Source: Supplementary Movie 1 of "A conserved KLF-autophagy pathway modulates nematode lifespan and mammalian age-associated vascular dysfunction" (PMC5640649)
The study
The authors change the levels of KLF transcription factors in the nematode C. elegans and in mammalian cells and mice, and test effects on lifespan, autophagy and signs of ageing, including locomotion in worms.

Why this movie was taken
It is one of six locomotion recordings, of wild-type (N2) and klf-3 overexpressing worms at 1, 5 and 9 days. This one is a wild-type N2 worm aged 1 day (probably day 1 of adulthood; the movie legend does not say). One worm was placed on a fresh agar (NGM) plate without bacterial food and filmed through a stereomicroscope with a digital camera. There is no fluorescent marker; the worm is dark on a pale background. Single panel. An automated tracker with a motorised motion system was used, so background shifts may be stage movements. Methods give 2 images per second for 2 min, with the first 30 s discarded; how this maps to the file's frames is unsure, and many frames are repeats. No clock or scale bar is seen.

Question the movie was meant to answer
How does a wild-type worm of this age move on a food-free plate, in posture, direction and speed?

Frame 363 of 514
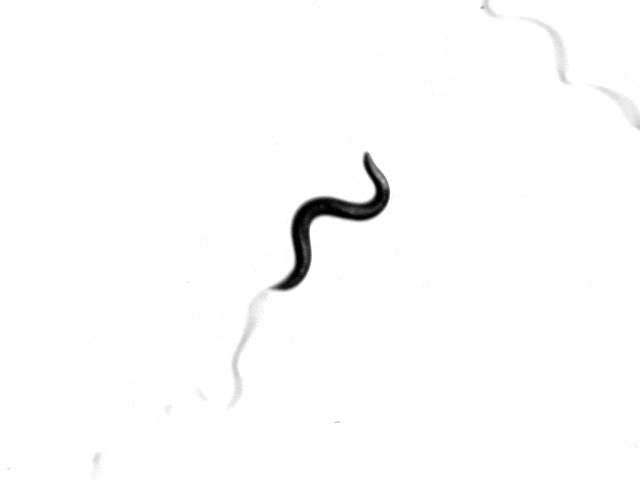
A wild-type worm crawls by bending its body dorsoventrally while lying on its side. Four strips of body-wall muscle pull on a flexible cuticle held taut by internal pressure. From other work, cholinergic motor neurons contract muscle on one side while GABAergic neurons inhibit the opposite side, and stretch feedback through B-type motor neurons helps pass each bend along the body (PMC8560089). In forward crawling, bends start near the head and travel tailward, pushing against the groove the worm presses into the agar; AVB interneurons promote this, and AVA interneurons promote reversal. After removal from food, worms typically search locally at first, with frequent sharp turns, and after roughly 15 minutes roam farther with fewer turns (PMC4358340); how long this worm had been off food is not given. The recording probes how well this neuromuscular system works in a young animal, as a baseline for ageing and for klf-3 overexpression.

Here the worm holds a well-formed wave: three strong alternating bends with a slight counter-curve at the upper tip, and no flaccid or straight stretch, so muscle is contracting in alternation along the whole body. The upper end is probably the head, being blunter and paler, as expected of the pharynx ahead of the granule-filled intestine. A wavy track meets the sharply pointed opposite end, probably the tail, which suggests recent forward crawling. One frame cannot confirm direction or give speed.

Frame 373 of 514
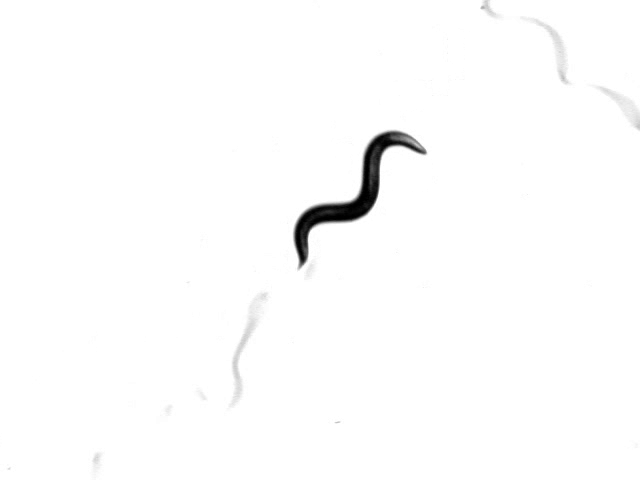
The worm is crawling forward, which settles the direction left open earlier: the paler end leads and is very likely the head, while the pointed tail follows and uncovers fresh track behind it. Older tracks on the agar stay fixed, so this is the animal's own progress, and not stage movement; the body slides about a fifth of its length along its own path.

The head first extends, then swings to the opposite side and starts a new bend, which deepens and comes to lie farther behind the tip as the neck follows. The existing bends stay near the same places on the agar but slip back by roughly 5–8% of a body length, so grip is good but not perfect. The body slides through them and they shift tailward along it; the rearmost one runs almost off the tail. From other work, head motor neurons such as SMD and RMD steer these swings, and stretch-sensitive B-type motor neurons relay each bend backward. That relay looks intact here, though real speed cannot be read without reliable timing.

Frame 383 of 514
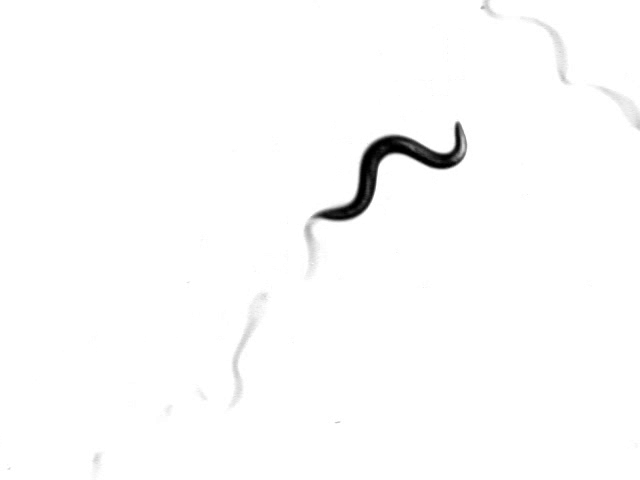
The worm keeps crawling forward and completes another half-cycle of head bending. The head first pushes straight on out of the previous bend, then the neck muscles on the opposite side take over and swing it sharply the other way, into a tight hook. The preceding bend stays almost fixed on the agar while the body slides through it, so it passes from just behind the head to nearly mid-body. At the rear, the last bend runs off the tail and leaves a curved track of matching shape.

The worm advances roughly a quarter of its length, with little slip, so the groove is turning lateral pushes into thrust efficiently. Head and tail stay in step, which again fits an intact relay from neck to tail.

The hook is deep; it may be a normal steering swing or the start of a turn, depending on whether the body follows it. No reversal occurs here.

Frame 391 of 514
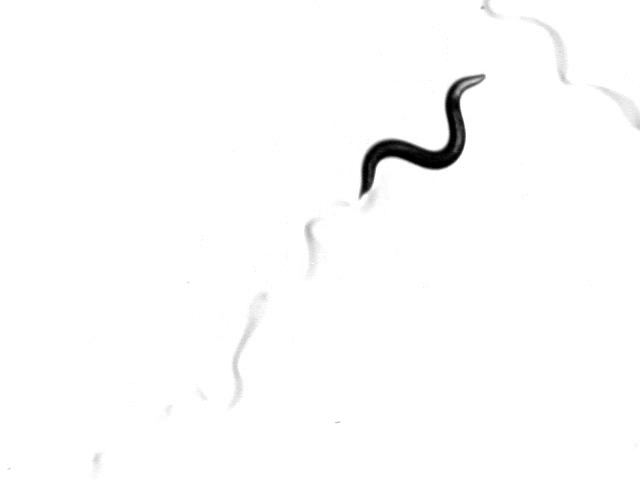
The worm keeps crawling forward, and the deep hook turns out to be an ordinary undulation rather than the start of a sharp turn. The neck and anterior body follow the head through it, so the bend now lies nearly halfway back, almost unmoved on the agar and only a little shallower than before. The head first extends out of the hook, then swings to the opposite side and begins the next bend, which returns the worm to its general course.

This alternation implies that muscle activity at the head has switched between the dorsal and ventral sides. Probably proprioceptive feedback helps end each swing, while B-type motor neurons carry the older bend backward, though the movie cannot show neural activity.

The tail leaves the rearmost bend and uncovers fresh track as the head gains new ground, roughly a quarter of a body length. With little slip and no reversal or pause, the young animal is converting each bend into steady progress.

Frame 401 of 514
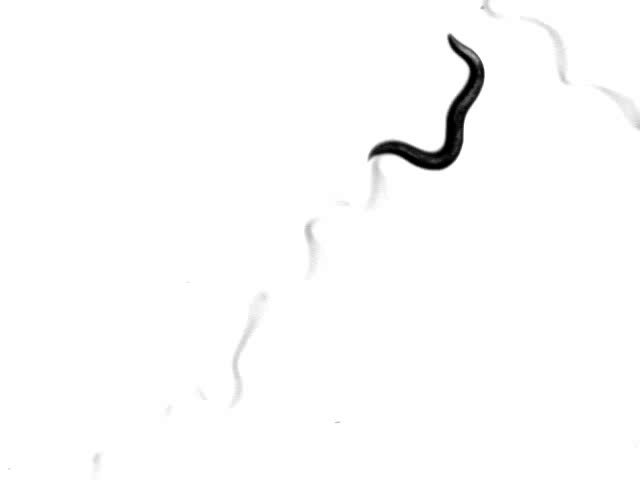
The worm keeps crawling forward and completes another half-cycle at the head. The head extends briefly, then muscle on the opposite side takes over and curls the tip across the worm's midline. The swing is quick at first, then the head pushes out along its new direction while the neck follows and turns the curl into a broad bend.

The bends behave differently along the body. The deep posterior one stays almost fixed as the body slides through it, and the tail leaves the rearmost one. The bend just behind the neck becomes shallower and slips backward over the agar as the anterior body straightens, so the low slip noted earlier does not hold for every bend. Probably the strong opposite contraction ahead pulled it open, or it was relayed at lower amplitude.

Heading veers modestly as a result, as in gradual steering, with no reversal. Progress is roughly a sixth of a body length. Wave propagation remains coordinated, with amplitude varying from bend to bend even in this young animal.

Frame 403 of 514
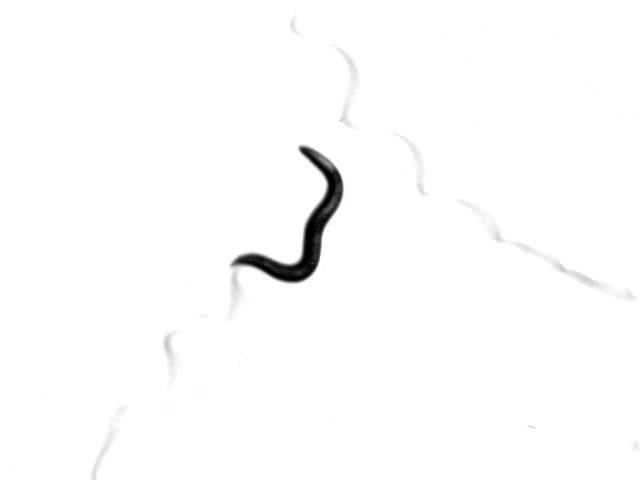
The worm makes only a small forward advance here, and its posture barely changes. The large jump in its position is shared by the old tracks, so the stage moved and the worm did not make a sudden burst of speed. Measured against those tracks, the tail moves forward by only about 2–3% of a body length, while the neck and posterior bends stay almost in place.

The clearest change is at the head. The slight counter-curve at its tip flattens, and the tip swings toward the inside of the neck bend. Muscle on that side probably regains dominance at the tip, extending the current bend and perhaps delaying the next half-cycle. A brief exploratory head movement could look the same. Most of the change falls in the first step and little in the second; frame-to-frame steps are uneven even while the worm crawls steadily, so this is no evidence of a pause. The sustained bends and slight advance fit continued forward crawling, with no reversal.

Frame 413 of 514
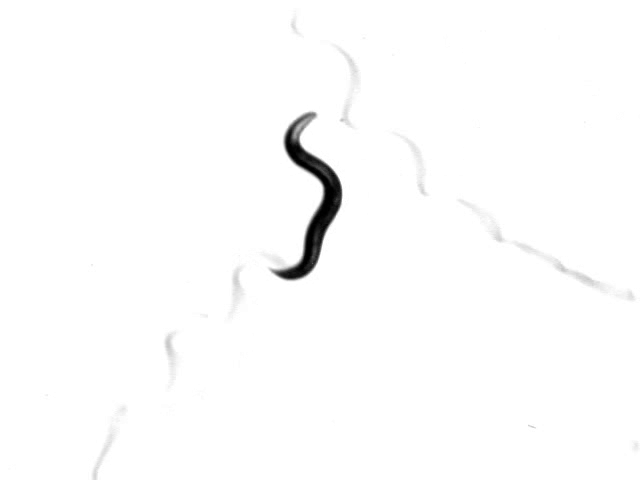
The worm keeps crawling forward and completes the head swing that had just begun. Muscle on the inner side of the neck bend stays dominant and pulls the head round into a hook, so the earlier inward movement of the tip was more likely the start of this stronger contraction than a brief probe. The opposite side then takes over, first at the tip and then in the neck: the head lifts out of the hook and forms a new bend facing the other way.

As the head pushes on, the hook opens into a broader bend but holds its place on the agar. The body slides through it, carrying it to about 40% of the way back, while the tail leaves the preceding bend and exposes matching track. Progress is about a fifth of a body length, with little slip. Probably head motor circuits set each swing's depth, while body circuits and the groove even it out, so a deep hook does not become a sharp turn.

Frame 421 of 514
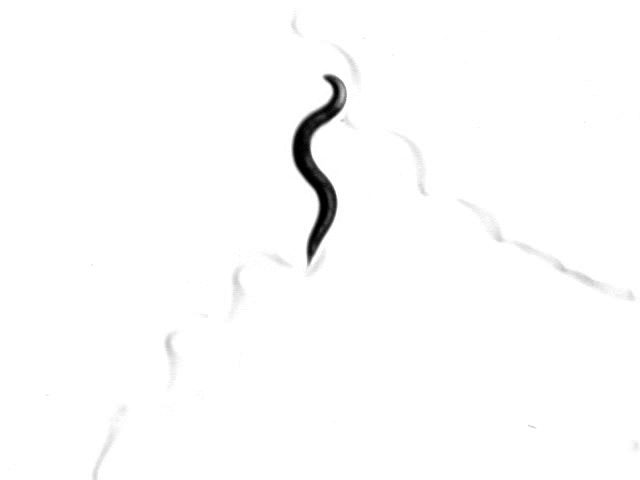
The worm keeps crawling forward and completes another half-cycle at the head. Muscle on the inner side of the new bend first stays dominant, swinging the head farther across the worm's course. The opposite side then takes over at the tip, and the contraction spreads into the neck as a curl becomes a hook. Meanwhile the body slides through the older bends: the neck bend now lies about 40% of the way back, opening by roughly a quarter and drifting slightly inward. The tail leaves the hindmost curve, exposing matching track, and progress is again about a fifth of a body length.

The head's inward swing peaks and begins to relax just before the tip reaches an old track; the opposite bend appears as it gets there, and the head runs briefly along the track's edge before curling away. Touch or the groove's edge may have guided it, but the early relaxation fits the ordinary rhythm, so contact need not be the cause. The worm shows no reversal of crawling or avoidance. Probably head circuits again set the swing while B-type motor neurons relay the older bends.

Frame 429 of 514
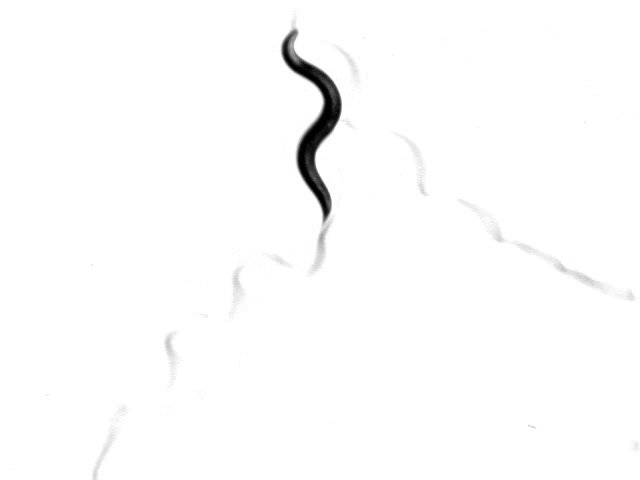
The worm keeps crawling forward and passes through another half-cycle at the head. Muscle on the inner side of the hook first stays dominant while the head pushes out across the worm's course. The opposite side then takes over at the tip, and the contraction spreads into the neck as the head turns back toward the general direction of travel. The former hook, now a broad bend, lies about 40% of the way back because the body has slid through it. The older bends slip backward slightly and the mid-body bend becomes shallower, so the grip is good but not perfect. The tail leaves most of the hindmost curve, and progress is again about a fifth of a body length.

This time the head begins to switch sides on agar clear of any visible track, and only then reaches the old one. That weakens the idea that contact is needed for the switch and favours the intrinsic rhythm, probably set by head motor circuits with proprioceptive feedback.

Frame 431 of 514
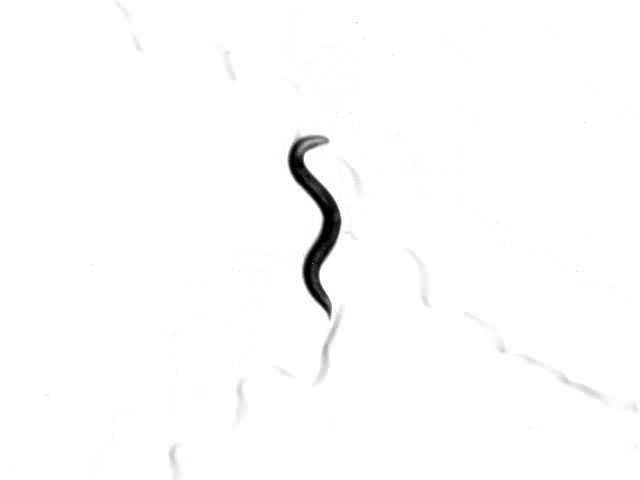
The worm keeps crawling forward as the bend that had just begun at its head deepens into a hook. Muscle on the inner side of the neck bend stays dominant, so the head swings until it points almost straight across the line of travel. Most of the swing comes first; the head then pushes out along this new direction. The whole scene shifts with the stage, but measured against the old tracks the tail advances only about 7% of a body length. The mid-body bend stays almost in place and the posterior one slips back slightly.

The hook carries the head away from the short piece of old track it had just reached. Because the curl toward this side began before that contact, the swing most simply continues the intrinsic rhythm, although touch could have deepened it. Earlier hooks of similar depth opened into ordinary bends or were simply followed by the body, so this is probably another steering swing; the body has not yet followed it, and there is no reversal.

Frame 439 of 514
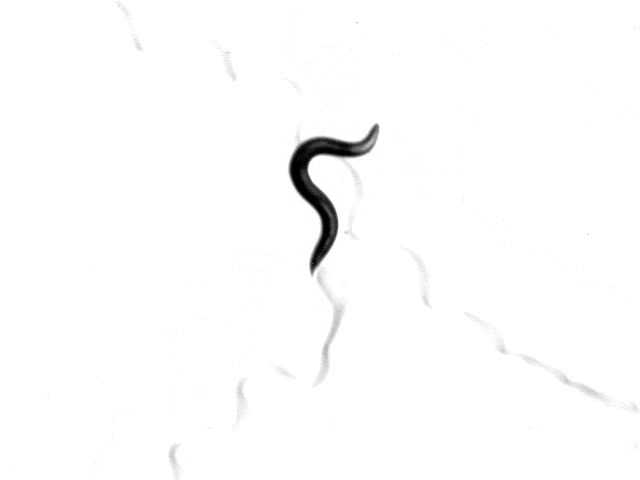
The worm keeps crawling forward, and its body now follows the deep hook. Muscle on the inner side of the hook first tightens the curl at the tip, then the head straightens as it pushes out across the former line of travel. The opposite side takes over late and quickly, flicking the tip back toward the earlier heading.

The hook stays almost fixed on the agar and now lies roughly 40% of the way back, so about a fifth of a body length has slid through it. The mid-body bend moves slightly inward, and the tail leaves the hindmost one, exposing matching track. Unlike the last two hooks, which lost about a quarter of their angle by this stage, this one opens hardly at all; it stays near 140 degrees, leaving the front of the body roughly sideways to the earlier course. That suggests a stronger steering bias, probably set by head motor circuits, though the counter-swing may partly correct it. An earlier deep hook also kept most of its angle without becoming a sharp turn, and this is neither a reversal nor an omega turn.

The head passes the end of an old track without following it, and switches sides only afterward, so the groove does not capture its path here.

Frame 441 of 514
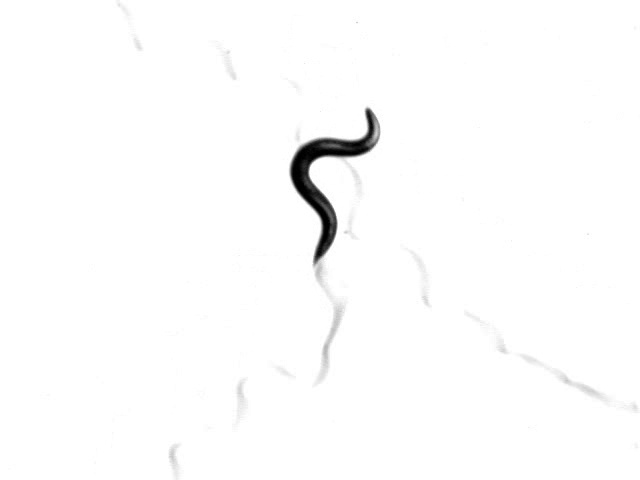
The worm keeps crawling forward while the counter-swing at its head grows into a true bend. Muscle on the newly dominant side spreads its contraction from the tip into the neck. The head curls through most of its arc early, then turns more slowly until it points along the earlier heading and slightly past it.

This supports the idea that the counter-swing offsets at least some of the last hook's turn, although only the head has turned so far and the region behind the neck still lies across the old course. Behind it, the deep hook and the posterior bend hold almost still on the agar as the tail slides forward about 4% of a body length and uncovers matching track. The head therefore sweeps much faster than the body advances, probably because head motor neurons drive the thin tip with little resistance, whereas the body must follow its groove. There is no reversal.

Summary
A wild-type worm crawls by alternately contracting dorsal and ventral body-wall muscle. From other work, head motor circuits start each bend, and stretch-sensitive B-type motor neurons relay it backward while GABAergic neurons inhibit the opposite side (PMC8560089). The movie shows the movement, not this neural activity.

The worm crawled forward throughout the annotated frames (363–441). Its paler head led with seven or eight side-to-side switches, while the body slid through bends that mostly held their place on the agar and the tail uncovered matching track. From 363 to 391, it advanced by regular bends, and the body simply followed the deep hook seen at 383 as an ordinary undulation. Around 401, an anterior bend became shallower and slipped backward as the course veered. From 413 to 429, strong bends resumed at the head. Between 429 and 441, the head reached and passed an old track, and a deep hook turned the anterior body across its course before the head swung back. Stage shifts near 403 and 431 were not worm movement.

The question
The movie answers this partly. Posture is clear: the worm keeps alternating, well-formed bends, with no limp stretch (363, 391, 429, 441), although their depth varies. Direction is clear: the leading head and newly exposed track show sustained forward crawling (363 to 391, 413 to 429), with gradual steering and no reversal or omega turn up to 441. Shortly afterwards (about 448–480), one much deeper head bend, a little over 200 degrees, passes back along the body, and the worm turns by roughly 100 degrees, omega-like, still without backing up. Speed is not answered in absolute terms. Corrected for stage shifts using old tracks, net displacement is about 1.4 body lengths from 363 to 441, but uncertain timing, uneven frame steps and the missing scale bar prevent conversion. One worm and part of one recording cannot establish an age norm or klf-3 effect.

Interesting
First, the course turns by roughly 40–45 degrees between 363–391 and 413–441, measured on the body centre over whole undulations (about 25 by the tail, which follows the older path), without a reversal. Meanwhile bends to one side stay near 90–120 degrees, while the opposite bend near 401 collapses from about 77 to 28. Unequal dorsal and ventral bending therefore accompanies the veer. I am fairly sure of the veer, less of its neural cause. In other work, killing SMDD or SMDV neurons makes worms circle to one side (PMC6010301), so curvature analysis across many worms with SMD silenced would test it.

Second, the worm crosses or passes old track without being captured by it. At 429 its head switches sides before contact, and at 414–417 the swing begins to relax just before the tip arrives. The intrinsic rhythm may therefore outweigh groove guidance. Confidence is moderate, from two encounters in one worm. Wild-type worms and worms lacking nose-touch neurons such as OLQ and FLP could be compared on smooth and grooved agar; mec-4, which serves gentle body touch, would be a less direct test (PMC3145979).

Third, hooks of similar depth have different outcomes: those at 413 and 421 open markedly as they pass back (129 to 71 degrees by 429, and about 122 to 75 by 431), whereas those at 383 and after 431 keep most of their angle (137 to about 108 by 403, and 151 to 134 by 441). Each pair includes one bend to either side, so a fixed dorsal or ventral difference does not explain it. Head and body circuits may partly set bend depth independently, but local agar resistance could also explain it. Confidence is low. Calcium imaging of muscle and B-type motor neurons on agar of varied stiffness could separate these explanations.

